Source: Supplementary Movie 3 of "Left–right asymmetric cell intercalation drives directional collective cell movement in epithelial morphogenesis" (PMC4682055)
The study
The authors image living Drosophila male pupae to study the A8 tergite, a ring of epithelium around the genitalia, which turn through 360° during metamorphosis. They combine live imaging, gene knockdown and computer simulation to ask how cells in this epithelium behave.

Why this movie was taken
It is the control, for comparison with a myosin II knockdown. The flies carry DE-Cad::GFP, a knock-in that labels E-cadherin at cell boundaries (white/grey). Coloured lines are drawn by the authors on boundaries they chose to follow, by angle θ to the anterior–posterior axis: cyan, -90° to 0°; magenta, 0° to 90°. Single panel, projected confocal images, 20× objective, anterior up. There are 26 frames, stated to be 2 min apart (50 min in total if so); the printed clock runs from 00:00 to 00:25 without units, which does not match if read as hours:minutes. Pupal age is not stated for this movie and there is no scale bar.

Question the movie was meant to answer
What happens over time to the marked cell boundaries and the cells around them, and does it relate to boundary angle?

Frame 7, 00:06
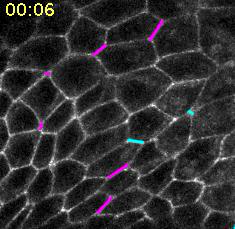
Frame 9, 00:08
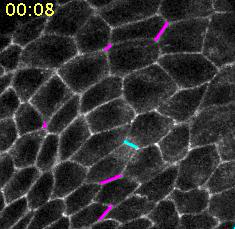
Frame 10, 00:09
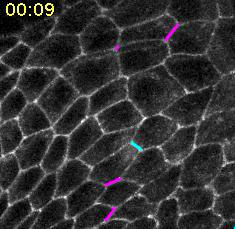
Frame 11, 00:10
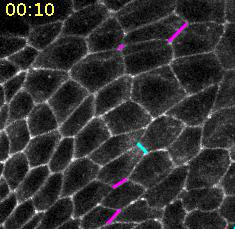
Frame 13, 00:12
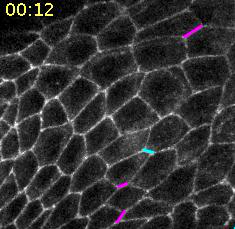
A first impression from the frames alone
Two exchange sites on opposite ends of one cell may be mechanically coupled: one opens as the other closes. The notes treat these as separate sites, but they bound the same cell. Both marked junctions collapse within about one frame of each other (frames 9 and 10), leaving the cell held between two four-cell points. The anterior point opens a short steep contact around frame 11 that stays very short. The posterior point is stalled until about frame 15, then grows steadily through frames 16-19. The anterior contact closes back to a point over about frames 18-19, as the posterior one succeeds. One cell's cortex may not support two new contacts at once, or growth at one end may change tension at the other. If so, neighbour exchanges would compete or cooperate through a shared cell and would not be independent events. Collapse and opening are seen; the coupling is inferred from one cell.

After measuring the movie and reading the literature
One cell's two neighbour swaps: one reverses
In turning fly tissue, one cell had neighbour swaps at both ends at once: one went through, while the other opened briefly and closed again, but nothing measured shows that one caused the other.

The coupling claim cannot be tested properly here, and the tests that could be run came out against it. It rests on one cell in one movie. No contact was ablated, and an attempt to score exchanges automatically missed the very example it had to find, so it counts for nothing.

What was seen is real. A diamond-shaped cell in the control movie has a marked junction at its front tip and another at its rear. Their markers are last drawn in frames 8 and 9. At the front, the left and right neighbours make a short contact of about 6-9 pixels up to frame 18, and it is gone between frames 19 and 22. At the rear, a new contact appears at frame 14, steps from about 7 to 12 pixels at 18-19, and persists. Hand readings and independent segmentation agree on this sequence; an automatic vertex fit is noisier. The original front contact may return in frames 24-26, at 1-3 pixels. Sharpness does not change.

The interpretation is not supported. Both new contacts are open in frames 14-18, so this cell held two at once. Their changes do not mirror each other: step correlation -0.27, p = 0.16, and +0.14 without the single 18-19 step. Across segmented junctions, opposite ends of a cell are nearly uncorrelated in control and knockdown, while touching junctions show the expected negative correlation. The control value at one frame, -0.037, is marginal, and most of those junctions are quiet, so weak or rare coupling remains possible.

Some evidence leans the other way. Three pairs of marked junctions at opposite ends of cells vanish close in time (p = 0.019), but this is post hoc, two pairs share a site, and p is 0.08 without the first pair. In one further pair one end opens while the other stalls. Shared local stress would also do this.

The source paper covers part of it. Fig. 3 shows these marked junctions and counts angles. Supp. Fig. 4 plots two intercalating junctions that fall near zero, regrow and shrink again. Neither examines two exchanges on one cell. Reversible exchange is reported in the fly notum, and mechanical influence between exchanges has been simulated for this tissue and left to be tested.

The best reading is one completed and one failed exchange sharing a cell. The cause of the failure is untested. Only the example is new.

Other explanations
1. Mechanical coupling through the shared cell (about 12%). For: closure and posterior step both fall at 18-19, in hand readings and in segmentation. One other pair is loosely similar: E and cyan share a cell, vanish within two frames, cyan opens and E stays near a four-cell point. Against: coexistence for five frames, no step correlation, null population test.

2. Shared local stress or a wave of exchanges (about 13%). For: marked junctions at opposite ends of a cell vanish close in time (3 pairs, mean gap 1.3 frames, p = 0.019), and a looser set of 6 pairs gives p = 0.016. Against: post hoc, two of the three pairs share site E, p = 0.08 without the index pair; affine strain shows no large step, although the wider box stretches 3.6% along x at 18-19.

3. Artefact: blur, tilt, marker cover or segmentation (about 5%). Markers hide collapse timing by about a frame, but the closure comes after they have gone, at unchanged sharpness, and appears in two separate measurements.

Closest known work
Nearest, PMC5703647 (opened, passages read): in the pupal notum neighbour exchange is reversible, quartets repeat it, and many four-cell points re-form the lost junction. Same: short contacts closing again in pupal fly epithelium. Differs: no directional movement; nothing on two sites of one cell in the passages read.

PMC5516087 (opened, passages read): simulation of this tissue by source-paper authors. Exchanges raise stress around them and make others more frequent, as a travelling wave; test in tissue left for later. Predicts promotion, not competition across one cell.

PMC11398538 (opened, passages read): simulated sheared tissue with exchanges triggering others.

PMC4775222 (opened, only the abstract returned): new contacts elongate in pulses tied to contractions of surrounding cells.

PMC6037471 (abstract only, not opened): vertices joined by a contracting interface move independently.

Left as new: only the example itself, a completed and a failed exchange overlapping on one A8 cell.

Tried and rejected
Event-level test (gained contacts lost again, with or without a same-cell partner): missed the index exchange, left only 3 and 7 unpartnered events, rejected as uninformative. Uniform local strain: no large step at 18-19. Area change of cell 36: about 1,040-1,190 px in frames 18-21, no jump. Rounding of the left neighbour (circularity 0.71 at frame 18, 0.80-0.82 in 24-26): gradual, cannot be timed to the closure. First two-vertex fit returned nothing, rewritten. Site F too complex to score. Sites B, D, left and right cyan viewed: both cyan sites separate, B slowly, D not scorable.

